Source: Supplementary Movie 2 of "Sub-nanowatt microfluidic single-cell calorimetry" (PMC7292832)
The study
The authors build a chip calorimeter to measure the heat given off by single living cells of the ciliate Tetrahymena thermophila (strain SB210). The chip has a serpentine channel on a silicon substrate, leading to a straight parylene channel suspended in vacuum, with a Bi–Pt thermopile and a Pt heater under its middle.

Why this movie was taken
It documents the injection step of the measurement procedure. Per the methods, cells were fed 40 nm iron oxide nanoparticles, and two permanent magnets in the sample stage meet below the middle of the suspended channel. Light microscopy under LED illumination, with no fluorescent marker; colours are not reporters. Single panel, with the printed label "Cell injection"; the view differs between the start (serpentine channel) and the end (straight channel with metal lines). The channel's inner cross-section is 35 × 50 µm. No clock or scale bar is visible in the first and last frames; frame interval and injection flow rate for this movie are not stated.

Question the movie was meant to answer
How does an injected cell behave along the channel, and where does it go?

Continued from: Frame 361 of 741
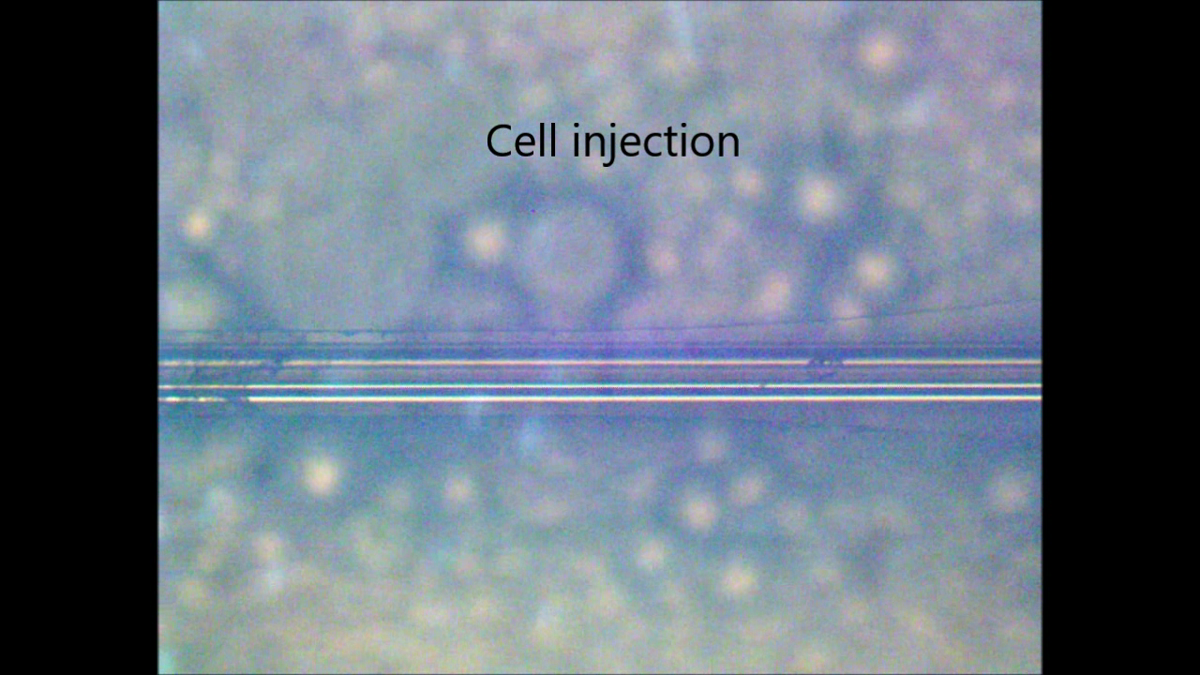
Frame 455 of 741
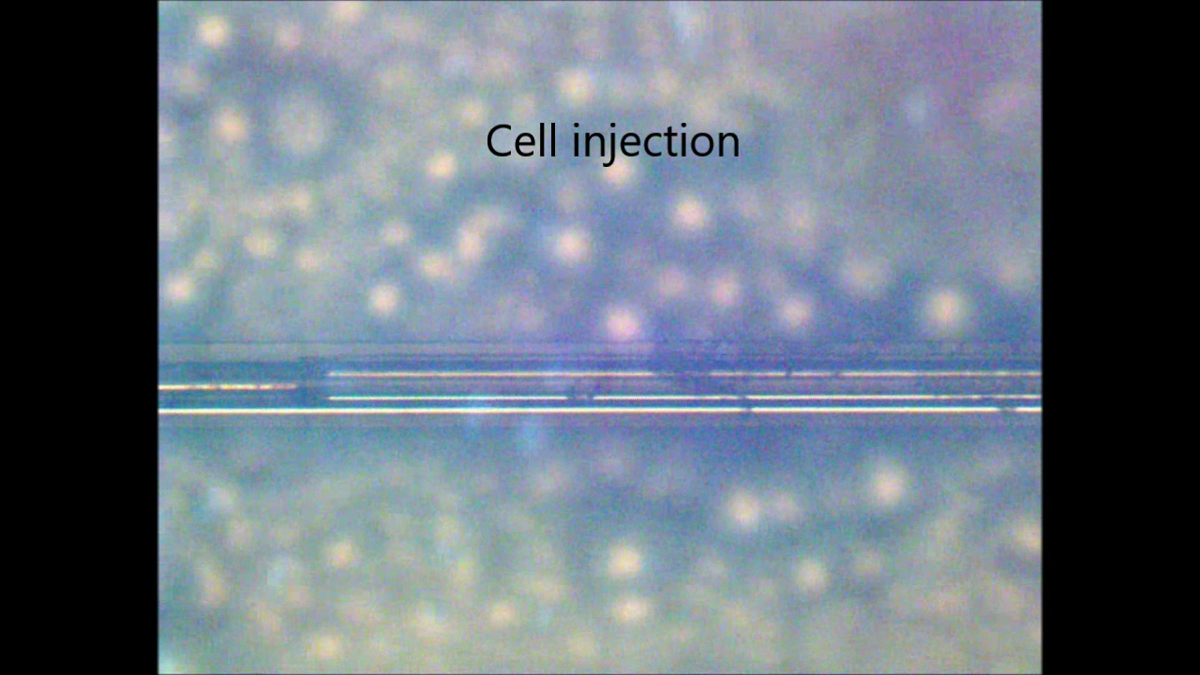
The cell makes a long run toward the measuring section, then slows. It advances less than one channel width by frame 377, still beside the wall opposite the leads, and leaves by about frame 385. It then sweeps some 25 channel widths downstream by frame 424, at up to about three widths in two frames, blurring as it goes. It can be followed through nearly all of this run and is hard to separate only while it crosses the densest fixed marks around frames 403–413. It then slows, covering about two and a half widths by frame 439 and one more by frame 455.

During the run the cell changes sides repeatedly: on the side away from the leads to frame 393, on the lead side at frames 395–397, back by frame 399, and on the lead side again from about frame 409. A stiff-bodied cell tumbling in fast shear could do this. So could helical swimming, which *T. thermophila* shows in open water [PMC8531007], with the helix stretched by flow. Renewed injection flow probably drove the run. The slowing could reflect weaker flow, wall contact or swimming against the current; a magnetic pull along the channel should strengthen nearer the magnets, so it does not explain the slowing by itself. No rupture is visible.

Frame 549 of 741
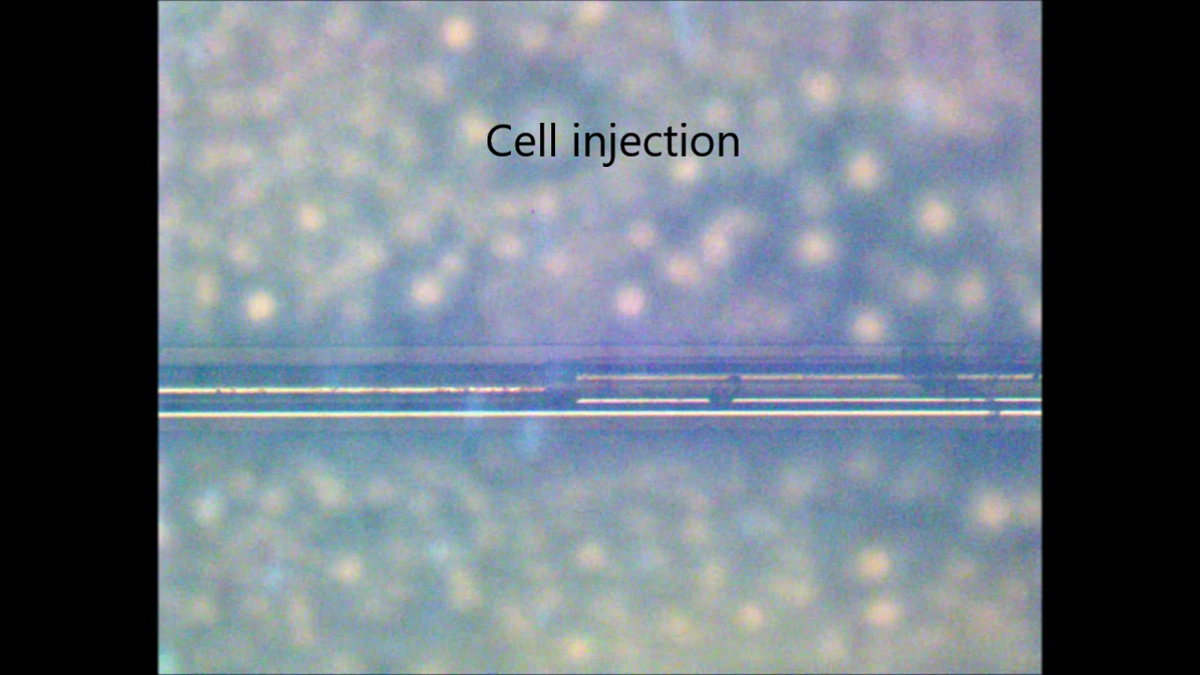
The cell slows to a stop about four channel widths short of the change in metal pattern and then holds its place. Measured against the chip, it advances a little under three channel widths, nearly all by about frame 495, and does not move from there to frame 549. The rest of its shift in the view is stage movement.

As it stops, the cell's dark outline changes from a compact form at the lead-side wall to an oblique one reaching across the lumen by frame 502, with its far end trailing upstream. The cell has probably swung or tilted, pivoting on a contact at the wall while flow or ciliary beating turns it, although bending of its soft cortex could look similar. Because the cell is about as long as the channel is wide, turning across the lumen would bring it into contact with both walls and could help hold it.

A stopped injection flow would explain the halt most simply, with adhesion or contact at both walls as alternatives. Magnetic holding of an iron-loaded cell is now more plausible than before, but earlier pauses farther from the sensor were reversible, so this one alone does not show capture. No rupture is visible.

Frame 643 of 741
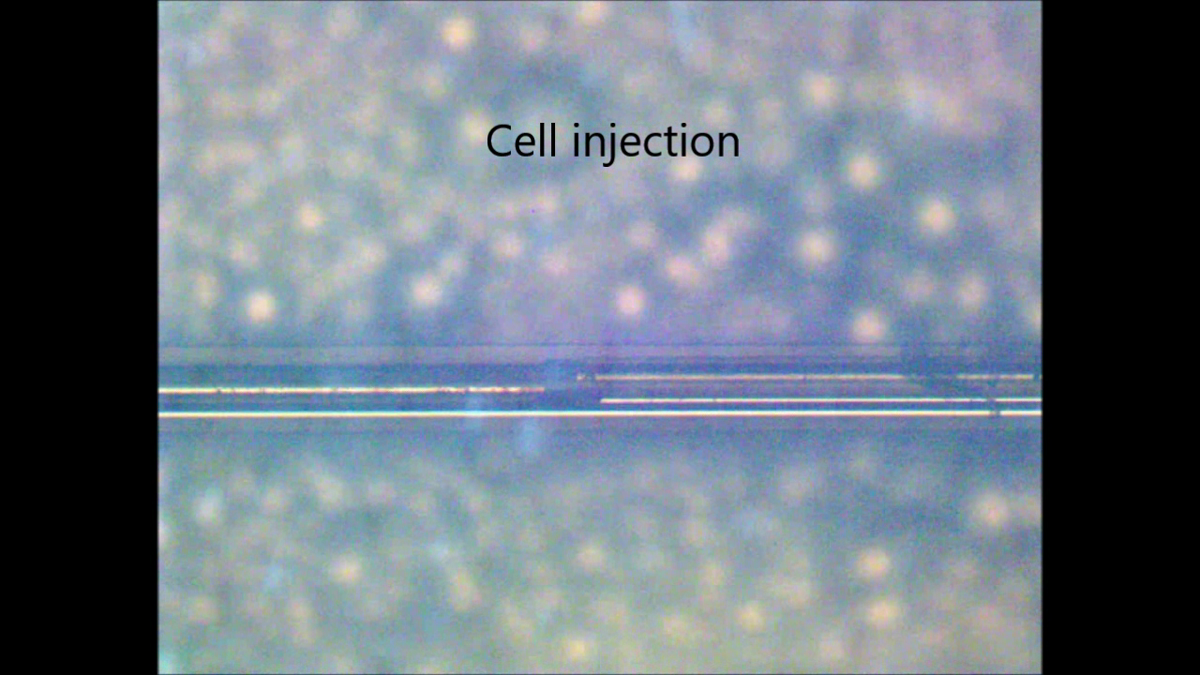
The cell leaves its resting place and moves on in two steps to the change in metal pattern, so its last stop was reversible too and does not show magnetic capture. It covers roughly three and a half body lengths. It stays put until about frame 557, advances by some one and a half lengths to frame 587, pauses until about frame 612, then makes the longer and quicker step to frame 632 and stops again at the ends of the metal lines. There it is known mainly because it hides the line ends, which were bare before it arrived, so its posture is uncertain.

The marks on the chip stay fixed, so the cell itself moves. Small pulses of injection flow, or cilia driving a cell dragged by wall contact, could each produce these steps. A magnetic pull may contribute near the sensor, but would not alone explain the pause. During the advance the cell stays stretched across the lumen but swings from oblique to nearly straight across by frame 627, as if the end that trailed upstream had caught up. Contact with both walls is therefore possible as it travels. Whether it stays here is still open.

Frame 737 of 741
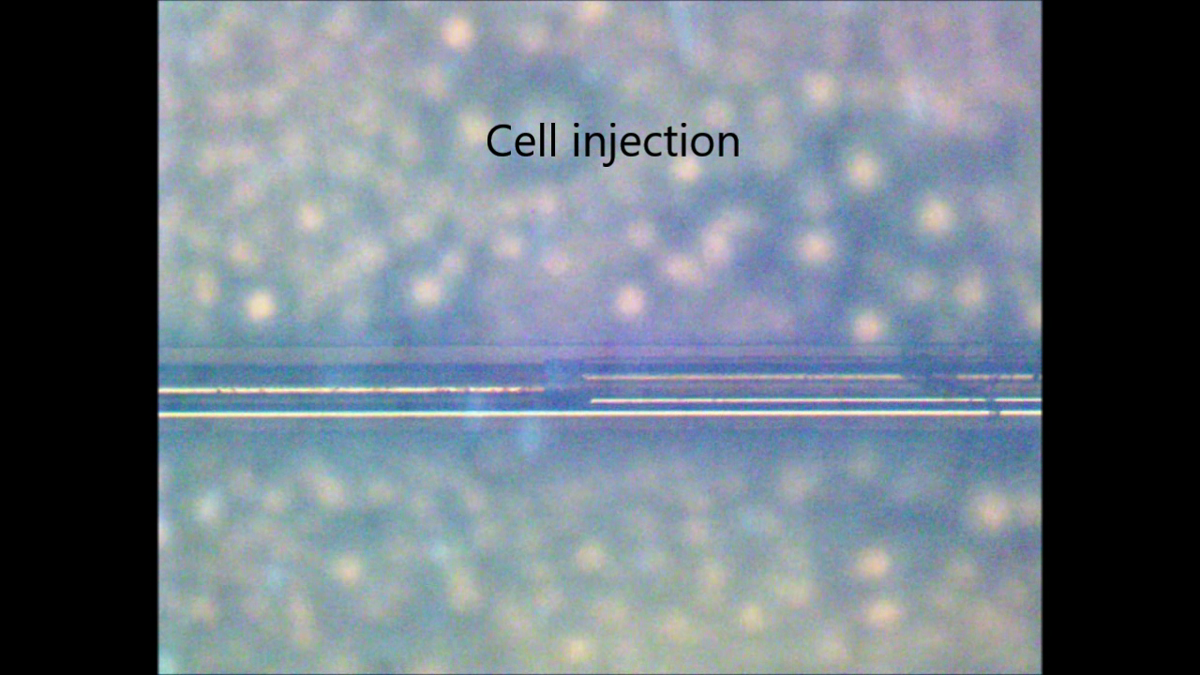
The cell stays at the change in metal pattern, in its longest hold so far, and then edges a little farther downstream. The dark form hiding the line ends barely changes from frame 643 to about frame 720, apart from small shifts of its edge across the upper line that suggest slight turning. Between frames 721 and 733 its upstream edge slides along both lines toward their ends. It uncovers about ten micrometres or so of the lower line and hides the tip of the upper line, which had shown before. Both changes go the same way, so the cell has moved downstream by about a quarter of its length, perhaps turning as it does so.

Arrested injection flow would explain the long hold most simply, and magnetic pull on ingested iron may help if this is the middle of the suspended channel, which these frames do not establish. A small downstream shift without further travel would suit a loosely held cell nudged by its cilia, by residual flow or by the pull itself. Earlier stops reversed, so capture is plausible but unproven. Viability, posture and heat output cannot be read here.

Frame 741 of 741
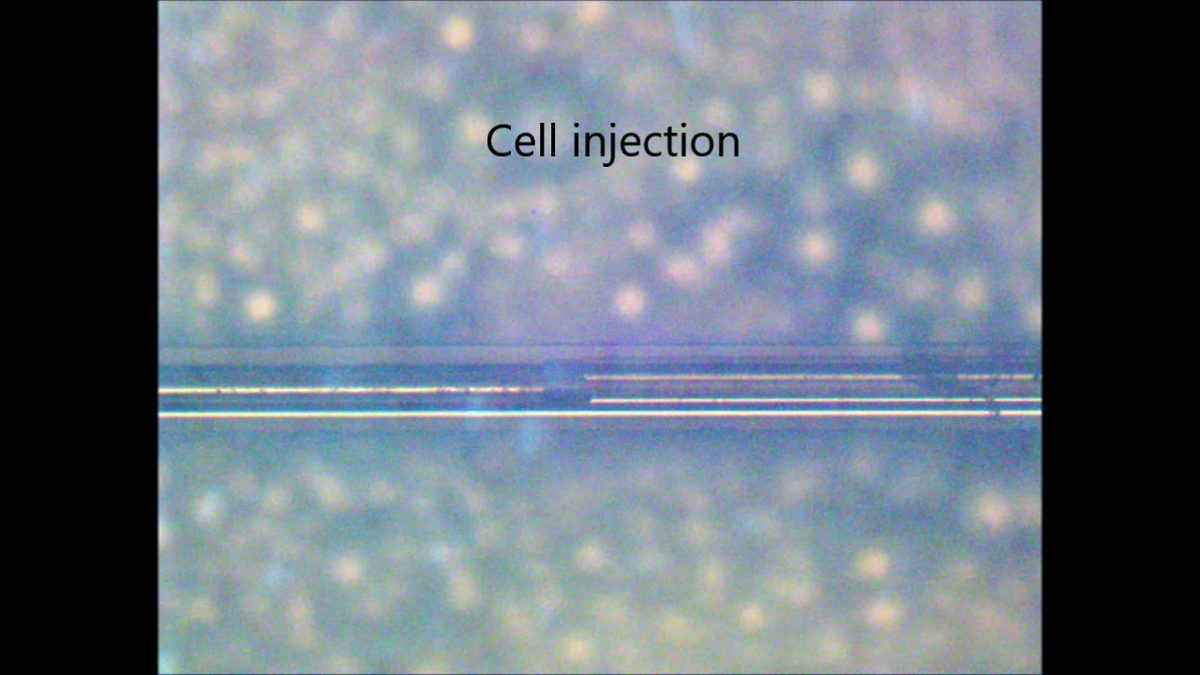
The cell appears to stay at rest through the last four frames, with no displacement beyond frame-to-frame noise. The line segments uncovered by frame 737 remain visible, so the small downstream shift noted then has neither reversed nor continued. The cell cannot be told from fixed chip structure by movement now, but it still hides the ends of both metal lines, which were seen bare before it arrived. That and its earlier tracking show that it is still here.

Four frames are too brief to distinguish stopped injection flow, wall adhesion and magnetic holding of ingested iron. A freely swimming *Tetrahymena* would normally travel visibly unless the frame interval is very short, so something probably restrains the cell. Overall, the movie shows stop-and-go transport, probably driven mainly by flow, with wall contact and perhaps swimming adding to it. It does not by itself establish stable magnetic capture, and viability and heat output remain unread.

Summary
A single *Tetrahymena thermophila* cell travels from the serpentine channel to a change in metal pattern on the suspended section. Its respiration and ATP use, including by ciliary dyneins, release the heat the chip is built to measure. Injection flow probably does most of the carrying, with wall contact and perhaps swimming modifying it.

The cell rests until about frame 43, rounds the bend by frame 65 and runs down the straight channel, nearly stopping at frames 107–119. It lingers against a stuck body from frame 153, then breaks away by frame 173. It crosses onto the suspended section around frames 201–217 and rests against the wall from frame 242 to 267. It then changes sides, stalls again (frames 311–345) and makes a run of some 25 channel widths (frames 385–424). It halts from about frame 495 to 557, four widths short of the pattern change, and reaches it in two steps by frame 632. It stays there through frame 741, edging about a quarter of its length farther downstream at frames 721–733. No rupture is visible; viability and heat output are not.

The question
The movie answers this largely. The injected cell moves downstream in stops and starts, alternating between sides of the channel (frames 153–183, 267–361 and 549–643), and ends at the change in metal pattern, where it hides line ends that were bare before it arrived. In the paper's removal movie a cell covers the same lower line end until a pulsed flow clears it within one frame, which supports this as the intended holding site. The movie itself does not show the cause of the stop: halted flow, wall contact or magnetic pull on ingested iron would look alike. In the paper's trapping movie, cells arriving with the flow gather near the interface between the magnets and stay, so magnetic holding is plausible here. Earlier holds reversed, and the last is longer but not proven stable. Without a frame interval or drifting tracer particles, speeds cannot be split between flow and swimming.

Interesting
First, the cell changes sides repeatedly, once slowly (frames 283–303) and several times during its fastest run (frames 393–409). The cell nearly fills the lumen, so each change moves its centre only about a quarter of its length; tumbling in shear or helical swimming, known for this species [PMC8531007], could do it. Confidence that it changes sides is high, that cilia cause it low. Comparing live cells with deciliated or fixed cells, with tracer beads at known flow, would test it.

Second, the cell looks crescent-shaped, with a dense upstream end, from about frame 89 to 173. The crescent precedes contact with the stuck body and outlasts it, so it is probably a rolled or tilted view of a cell with dense vacuoles at one end, not squeezing. Confidence is moderate. Focusing through a cell as it turns, with labelled vacuoles, would test it.

Third, the cell swings obliquely across the lumen as it stops (about frame 499), then turns nearly straight across as it moves on (by frame 627). A cell as long as the channel is wide would touch both walls, so friction may hold it; alternatively its iron-filled vacuoles might align with the field. Confidence is low. Repeating the stop with magnets removed, with unfed cells, and with cilia imaged would discriminate.

